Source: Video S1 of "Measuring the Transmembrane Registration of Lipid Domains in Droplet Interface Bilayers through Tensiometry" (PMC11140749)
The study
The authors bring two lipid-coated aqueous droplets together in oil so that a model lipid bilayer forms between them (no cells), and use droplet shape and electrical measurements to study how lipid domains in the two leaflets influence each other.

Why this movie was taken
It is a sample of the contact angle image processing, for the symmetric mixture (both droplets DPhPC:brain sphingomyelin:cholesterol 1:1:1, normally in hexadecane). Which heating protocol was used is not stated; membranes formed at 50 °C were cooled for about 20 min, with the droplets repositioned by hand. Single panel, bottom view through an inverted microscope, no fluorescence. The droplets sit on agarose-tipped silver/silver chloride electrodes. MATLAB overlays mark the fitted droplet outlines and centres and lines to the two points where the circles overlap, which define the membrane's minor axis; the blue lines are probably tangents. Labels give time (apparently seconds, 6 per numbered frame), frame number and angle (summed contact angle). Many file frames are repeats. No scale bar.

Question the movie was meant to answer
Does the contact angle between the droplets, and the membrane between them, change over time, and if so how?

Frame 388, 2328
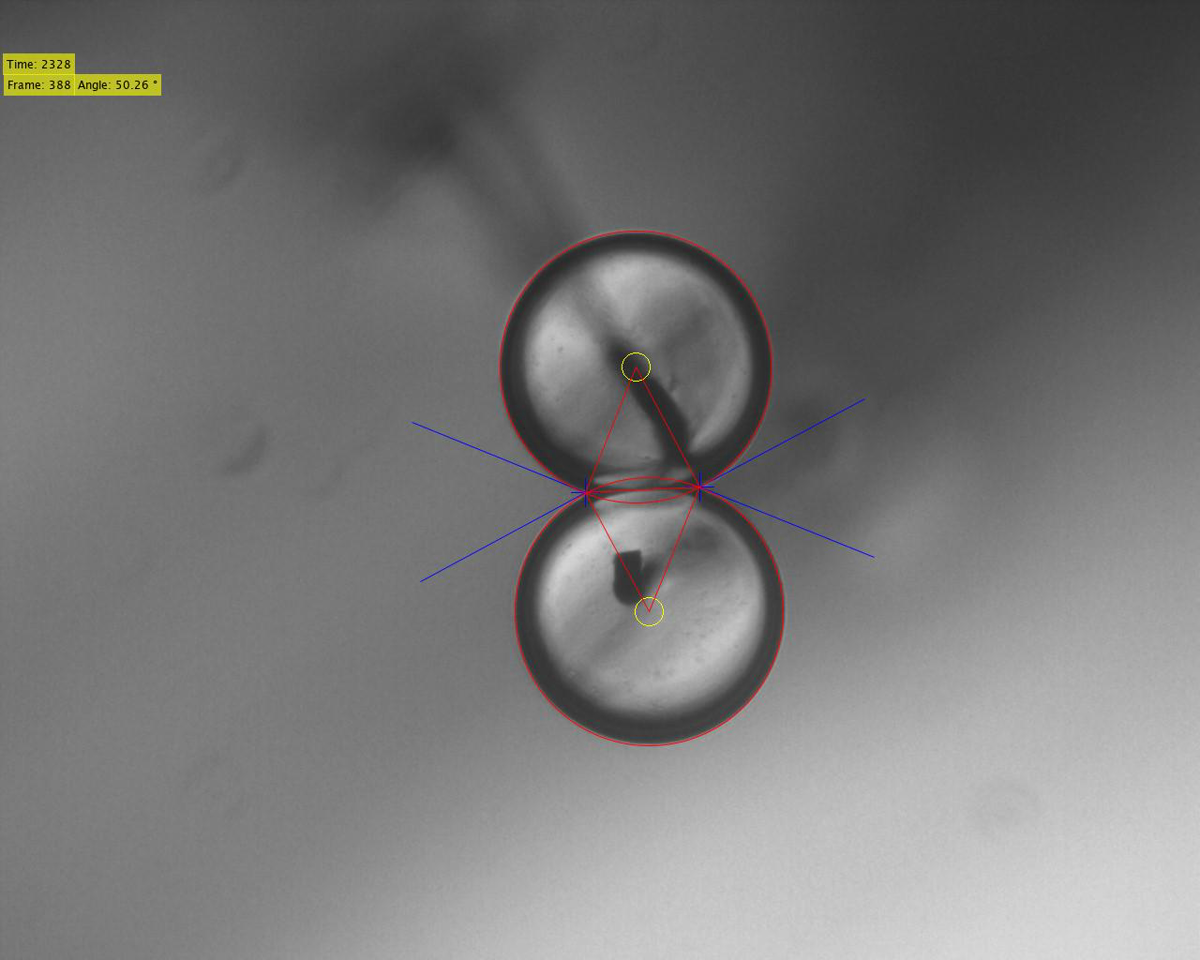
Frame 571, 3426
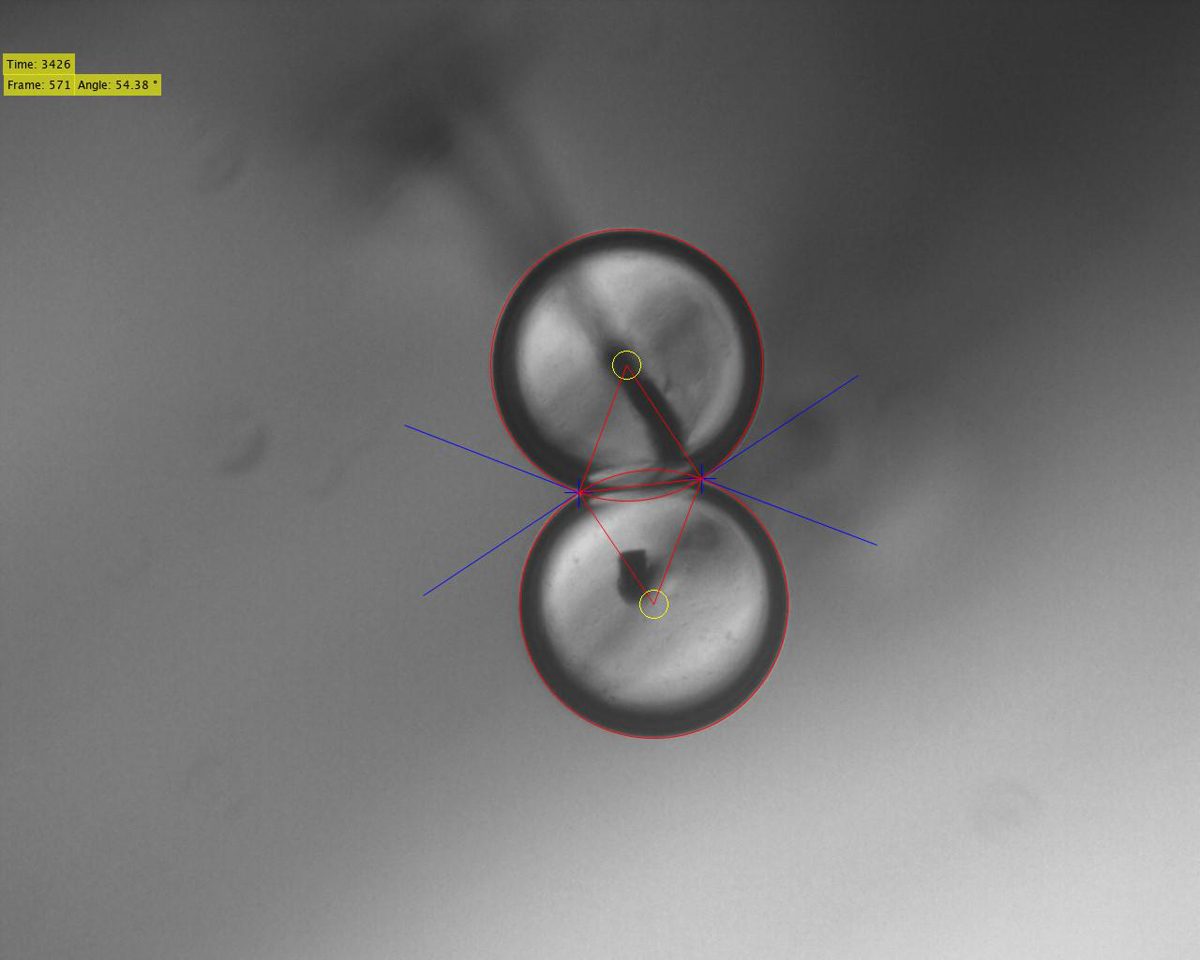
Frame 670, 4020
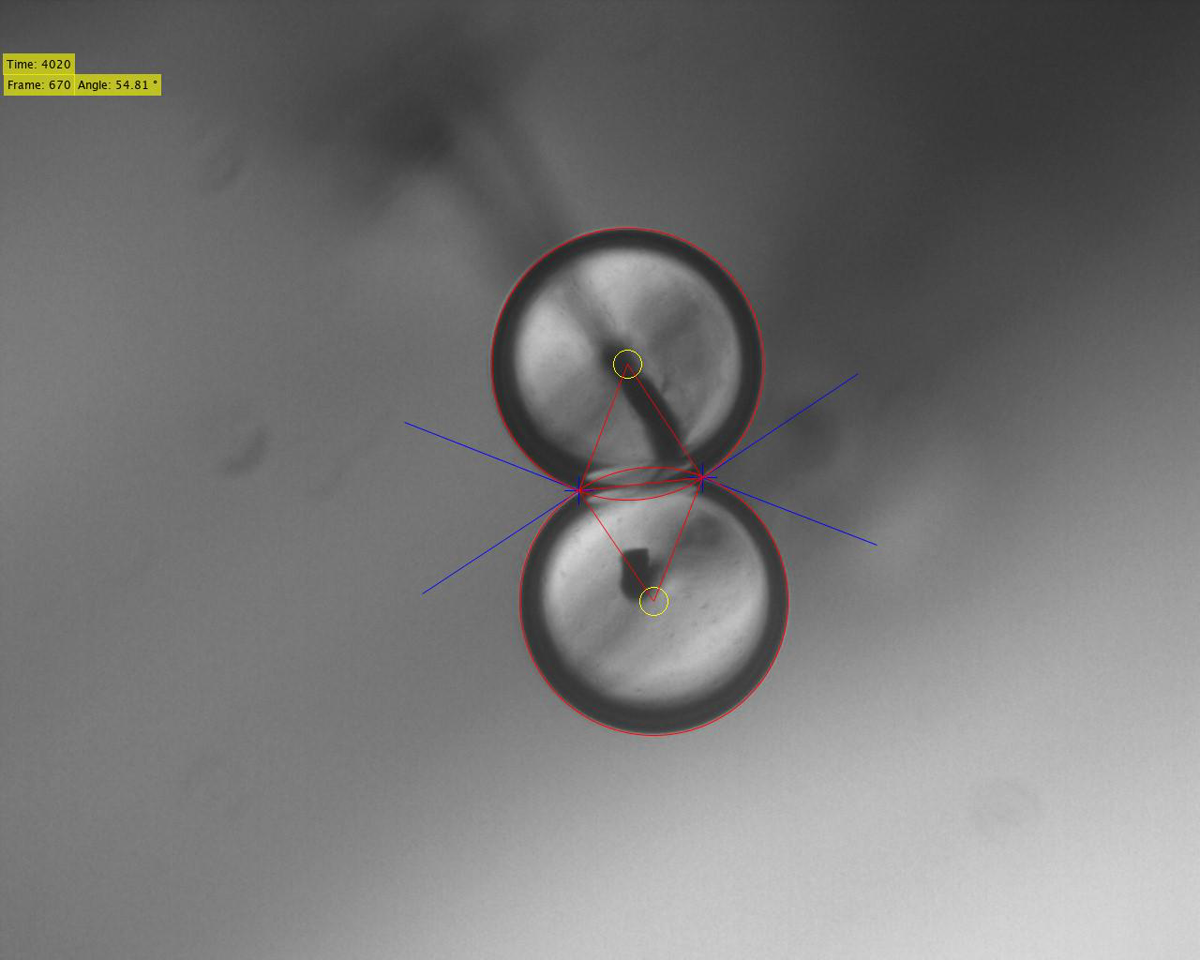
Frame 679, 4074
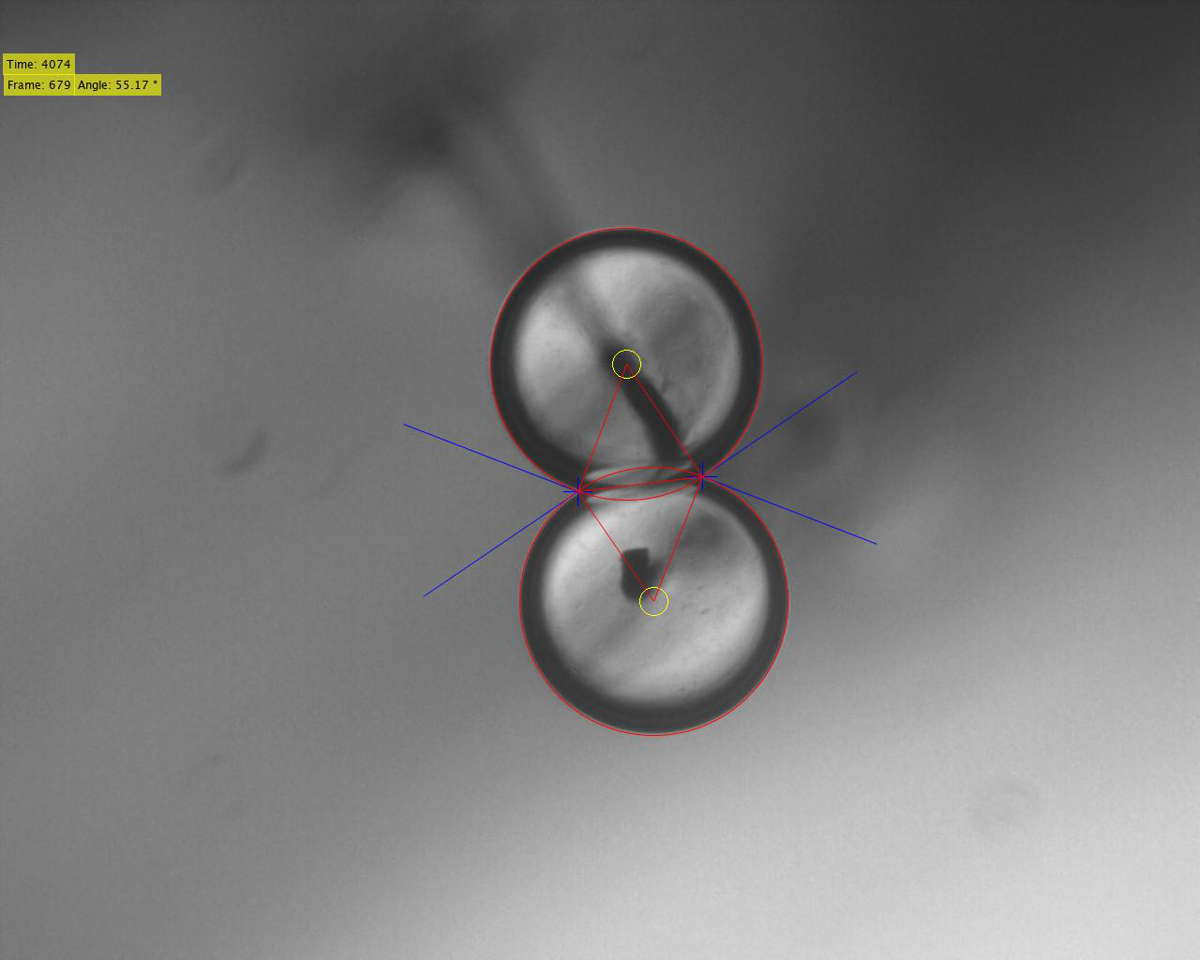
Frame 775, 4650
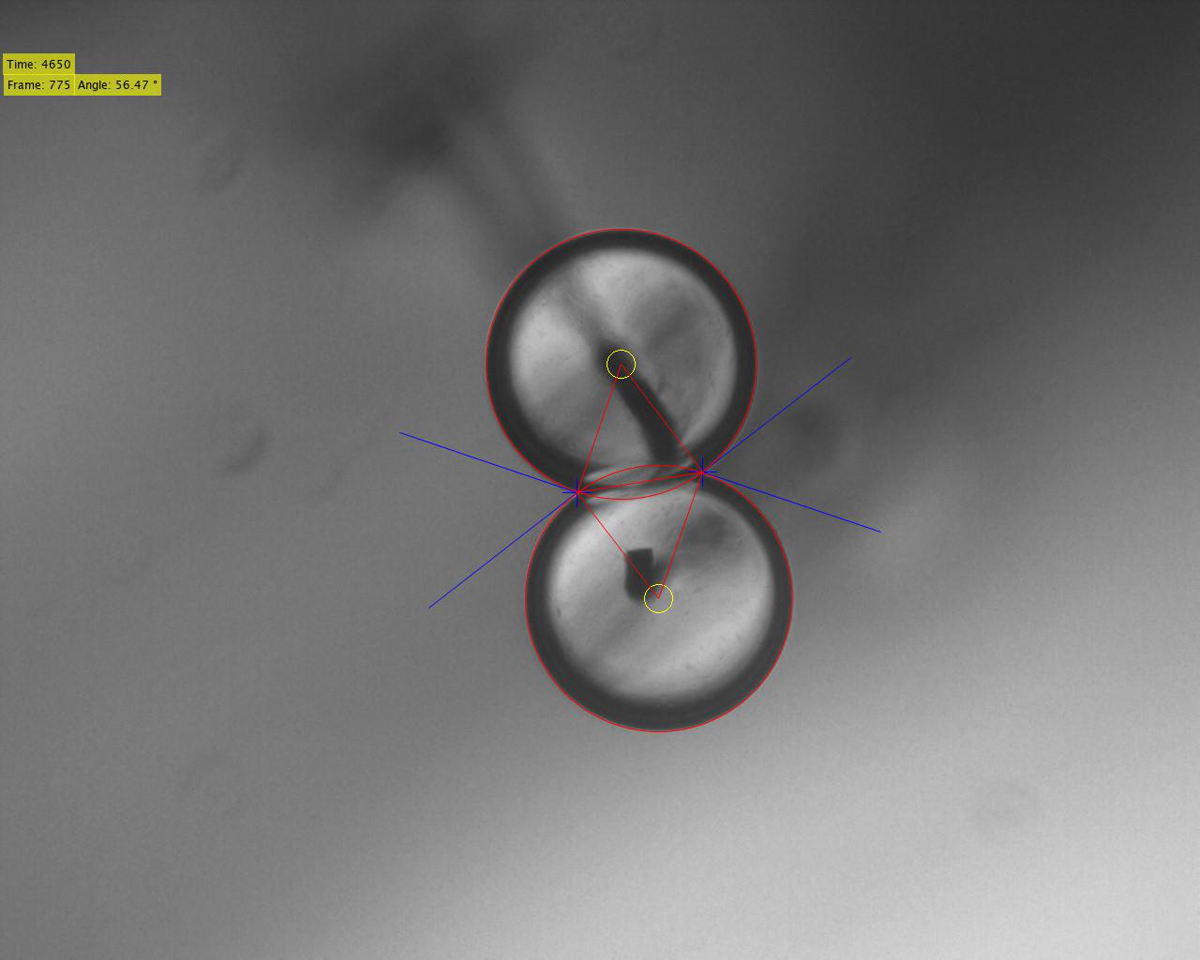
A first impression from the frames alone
The bilayer keeps zipping outward for almost two hours without slowing. Seen: after handling stops, the typical summed angle climbs from about 51° to 65–66° at roughly 6–9° per hour, with no plateau, and the droplets' own edges and centres draw together. Established: at equilibrium the angle rises when bilayer tension falls relative to monolayer tension, and simple drainage or relaxation after a push should decelerate. Inference: because adhesion energy scales as one minus the cosine of the half-angle, a steady angle rise means energy per area grows at a steady or slightly increasing rate. That also outlasts a 20-minute cooling ramp, if cooling began near the start. Candidates are coarsening or alignment of domains across the leaflets, exchange of cholesterol or sphingomyelin between oil and interface that changes monolayer tension, slow hexadecane loss, or electrode drift.

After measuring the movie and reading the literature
Model membrane keeps growing for two hours
In this one film the membrane between two droplets widens at a nearly steady pace until the film ends, but this slow widening is the paper's own main, plotted result, for which this film is the sample video.

Two water droplets coated with DPhPC, sphingomyelin and cholesterol share a bilayer. The wider their summed contact angle, the lower the bilayer's tension relative to the monolayers around it. The reader saw the angle climb from minute 39 to the end, without slowing. What cannot be tested comes first: there is one pair and one movie, with no temperature, capacitance, tension or domain image, so the cause is borrowed from the paper's averages.

The climb is real in this pair. Three edge definitions, one clear of the drawn overlay circle, give 12-14° at 6.8-8.1° per hour, rising in 19, 21 and 21 of 21 five-minute steps. Absolute angle differs by 4-6° between methods. No version is clearly curved, though the inner edge leans to slowing. A synthetic control shows that relaxation with a time constant of two hours or less would have been detected in every run, but one of about eight hours usually would not. The rise was mostly faster before minute 39.

The mechanical rival is electrode drift. The electrodes moved and the pair turned 14°. Along the droplet axis they first close by about 6 px, then reopen past the start, while the droplets approach at the same rate throughout. Against my reading, the straight distance between the electrode points ends 5 px shorter. Drift therefore cannot explain the late half, but may have helped early.

The inferred steady energy rise, about 0.18-0.20 to 0.27-0.28 mN/m, holds only if monolayer tension is constant; the paper reports that for an hour, though its plotted trace is shorter. The paper already narrows the reader's list of causes: averages are flat in pure DPhPC and asymmetric pairs and in never-heated mixtures after their approach, and capacitance does not rise as oil loss would require.

The source paper reports exactly this: gradual shifts in the abstract, continuing up to two hours, with this movie cited as the sample, plotted in Figs 8b and 10a, steady state not reached.

Mechanism stays open. Registration is inferred, not imaged, and the one successful membrane without DPhPC also rose, so packing or growth of ordered lipid within each leaflet also fits. The only thing left is that this pair is straighter than the average, which one pair with moving electrodes cannot establish. Sound, already published, low interest as a discovery.

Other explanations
1. Electrode drift or residual push (about 0.08 as main cause). Against: displacement along the droplet axis closes about 6 px by frame 892, then reopens to +7.6 px at frame 1432, while centre distance falls throughout, 238.9 to 221.8 px, at the same rate in both halves. For: the straight distance between my electrode points shrank, 191.1 to 179.2 px by frame 1036, recovering only to 185.7, so a net 5.4 px closer; the electrodes also sheared by about 30 and 16 px. The separation measures agree that the electrodes closed early and parted late; they disagree on the net sign. So drift cannot explain the late half and is not excluded as a contributor early. Tracking is through curved droplets. 
2. Oil loss (about 0.1). Should raise specific capacitance; the average for this composition made hot is flat to falling, about 0.50 to 0.45 µF/cm2 (Fig S1b, read by eye), and lower than for DPhPC at room temperature. For: membranes formed hot may trap oil (text; S4). 
3. Cooling (about 0.03). Reported complete by about 20 min; not logged here. 
4. Rising monolayer tension or lipid exchange with oil (about 0.1). Reported stable over 1 h, but the plotted representative trace is one run of about 10^3 s, near 1.04 mN/m; the second hour is untested. 
5. Droplet shrinkage or sagging (about 0.03). Small radius fall; holding radii constant changes the slope only from 6.8 to 7.6 °/h. 
6. Fitting artefact (below 0.02): three edge definitions agree on the rise.

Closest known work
Nearest: PMC11140749 (opened, source): same movie, same result, same candidate cause, with controls. Left as new: only that this one pair shows no clear slowing after 39 min, where the average bends. PMC6283991 (passages opened): models how a droplet contact 'zips up' as bilayer tension falls relative to monolayer tension; the physics, not a slow rise in raft mixtures. PMC9897439 (passages opened): hour-scale changes in DPhPC/hexadecane droplet bilayers under voltage training; stored electrical energy, untrained membranes unchanged over 240 min; different cause and readout. PMC7198703 (passages opened): review of interleaflet registration; says antiregistration has so far been observed only in silico, a reason for caution about the authors' mechanism. Searches in checks (titles and openings only) gave no other paper with a slow contact-angle rise of this kind.

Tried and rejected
The first automatic fit lost the lower droplet at frame 1, and its inner-edge angles, which used inner radii, were meaningless; replaced by a check. The first electrode tracker hit its 25 px search limit, so its axis-drift values were discarded and redone with a chained tracker. Rejected: camera drift and fitting artefact as causes of the rise; electrode push as cause of the late half. Not settled: absolute angle (overlay touches the outer edge), sign of net electrode displacement, slowing on scales of many hours. Not possible here: capacitance, temperature and tension logs for this pair, or a second movie.

